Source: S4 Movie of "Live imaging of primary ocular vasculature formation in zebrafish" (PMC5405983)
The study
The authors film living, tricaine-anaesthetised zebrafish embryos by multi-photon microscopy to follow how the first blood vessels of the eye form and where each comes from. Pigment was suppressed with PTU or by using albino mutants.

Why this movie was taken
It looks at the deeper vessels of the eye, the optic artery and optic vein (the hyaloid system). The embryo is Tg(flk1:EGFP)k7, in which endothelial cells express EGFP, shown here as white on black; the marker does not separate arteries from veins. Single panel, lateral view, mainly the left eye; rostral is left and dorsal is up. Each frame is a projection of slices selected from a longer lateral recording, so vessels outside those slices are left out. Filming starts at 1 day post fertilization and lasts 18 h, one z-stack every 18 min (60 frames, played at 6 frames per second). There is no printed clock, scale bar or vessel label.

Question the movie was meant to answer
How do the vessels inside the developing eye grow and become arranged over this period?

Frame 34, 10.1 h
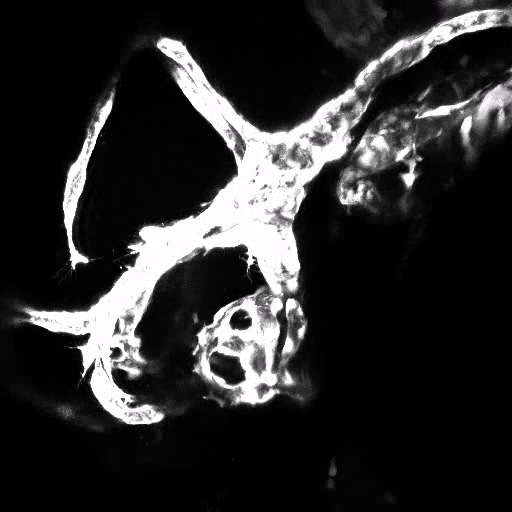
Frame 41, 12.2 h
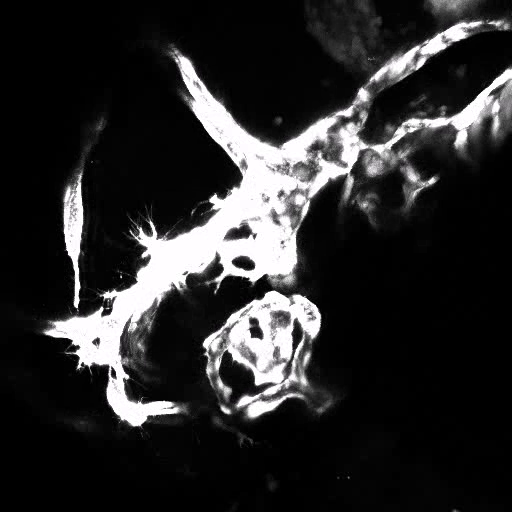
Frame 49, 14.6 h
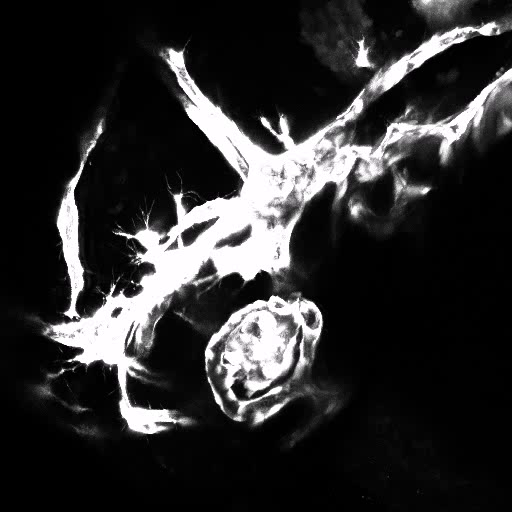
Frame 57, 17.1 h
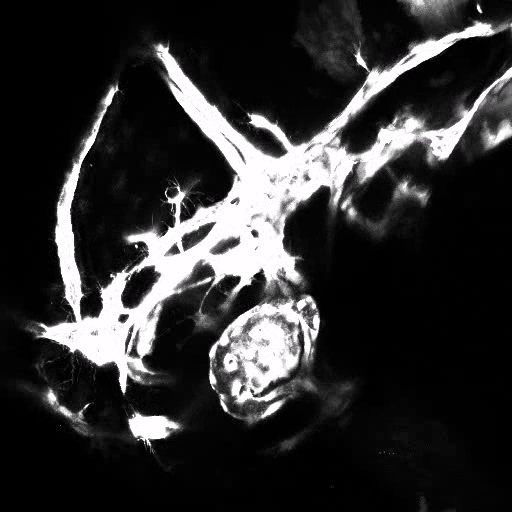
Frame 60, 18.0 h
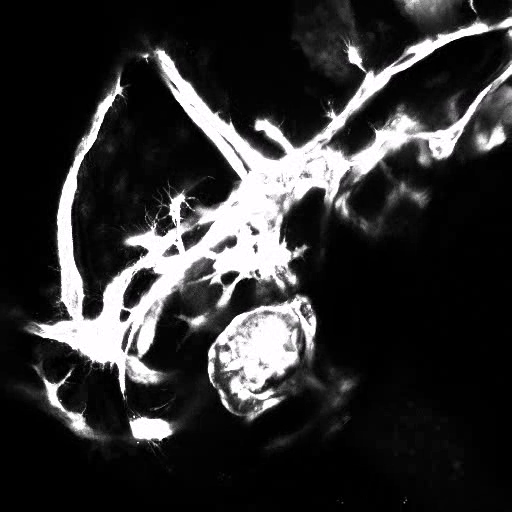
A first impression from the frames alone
A thin isolated strand appears hours before the star-shaped endothelial patch at about the same place. Frames: a faint, straight strand, not visibly joined to plexus or ring, is present at about 12.8 h and brightens by 13.7-14.6 h, pointing toward the ring. By 15.9-16.2 h there is a small branched process near the same place, and by 17.4-18.0 h a bright body with processes in several directions. The notes describe the patch only from 16.8 h and treat the plexus strand as reaching it. Inference: the patch may be an endothelial cell already present in the gap, or a long bridging protrusion that later draws a cell body in, so plexus sprouts would be meeting an existing target. The simpler alternative is the edge of a superficial vessel drifting into the selected slices.

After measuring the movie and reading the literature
Lone strand in eye gap: slice-selection effect
A thin glowing strand does appear in the dark gap beside the eye's inner vessel ring about three hours before a sprout reaches it and a star-shaped patch forms, but this movie leaves out other vessels that cross the same gap, so the strand's apparent isolation is probably an effect of the chosen slices, although one embryo cannot prove it.

During the second day the zebrafish eye gains three vessel sets: the hyaloid ring behind the lens, superficial vessels over the lens rim, and a choroidal plexus round the eyeball. S4 is a partial projection meant for the first. The reader saw a thin, unattached strand in the dark gap between dorsal plexus and ring, then a star-shaped patch, and asked whether a lone cell was waiting for the sprout.

The test that would decide this, tracing the strand through depth, cannot be run: only projections are available and the full-depth one is saturated in the gap.

The strand is real: 1 strand in 1 embryo, in 10 of 10 frames 42-51, nearly stationary, peak 60-255 over a background of 4, up to 35 px long. A plexus sprout reaches it at 15.6-15.9 h and the branched body follows. The order strand, contact, star is confirmed.

Its isolation is less secure. Correlation drops at 20->21 and 40->41, marking slice changes; the strand appears one frame after the second, and a faint spot is already near the place in frame 40. At high gain it borders a haze, with weak continuation toward plexus and ring.

S3 is the same embryo at full depth, matched with zero shift in 5 of 5 frames. A thick vessel group crosses the gap there before the strand is seen, where Figs 5, 7 and 9 place the dorsal ciliary vein, nasal ciliary artery and inner optic circle. The haze follows this group in 20 of 20 frames. Fig 6I, at 16:30, shows the same ring but an empty gap, whereas movie frames 55-57 show sprouts and patch; I infer a narrower slice choice that excludes their depth.

Against my reading: the strand lies on saturated S3 signal more than the gap does in only 3 of 10 frames; the later patch does in 8 of 8. Haze correlation is broad, and a 10-px shift is sometimes as good. The strand is compact and much brighter than its links in frames 45-48.

I therefore give about 50% to a superficial vessel edge or sprout and 35% to a choroidal sprout. In the one other embryo, sprouts meet from two attached sides, as the paper describes; attached superficial sprouts with long filopodia are published in PMC4406013. A lone endothelial cell (7-8%) is not excluded, but nothing specifically requires it. Cause and depth stay untested; the original z-stacks would settle them.

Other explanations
1) Choroidal plexus (CVP) sprout from the back or rostral side of the eyeball, about 35%. For: the paper says sprouts of the PMBC ventral branch and the OV root connect to each other (Fig 8D); S6 f8-13, another embryo, shows sprouts from two sides meeting, attached at their bases; the plexus sprout that joins the patch looks like these, and Fig 6I lacks both. Against: the haze it borders follows the S3 vessel group, which fits the superficial set better. 
2) A separate endothelial cell or detached protrusion already in the gap, about 8%. For: compact bright body f45-48, links only 15-29 grey levels, S3 not enriched under it. Against: first seen one frame after a slice change, other vessels cross the same gap, faint continuation both ways, no nuclear marker. 
3) Noise, compression or non-endothelial signal, about 2%. Against: a stable bright object in 10 of 10 frames. 
4) Undetermined, about 5%.

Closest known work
PMC4406013 (opened, passages), nearest paper besides the source: time-lapse of zebrafish superficial eye vessels; sprouts from the VRV and from the NRV/SAV junction send long filopodia toward each other and complete the anterior SAV at around 40 hpf. Same: long protrusions and two-sided meeting at about this age. Differs: attached sprouts, no isolated strand in the passages read. 
PMC5405983 (source, opened): superficial vessels over this region, and CVP formed by sprouts that meet. Differs: strand not mentioned. 
PMC7387577 and PMC12702683 were seen in search only, not opened. 
Left as new: nothing established; only the untested lone-cell reading.

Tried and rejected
Finding the strand in S3 as a separate object: fails because S3 is saturated there; a few horizontal processes are seen in the remaining dark window at about S3 f82-90. Overlap of the strand with the S3 vessel group: came out against enrichment (3 of 10 frames), so not used as proof. Start time as a developmental onset: rejected because of the 40->41 change. The automatic peak picker left the strand in f40, f41, f44 and moved to the sprout in f55, so those peak values are not used.

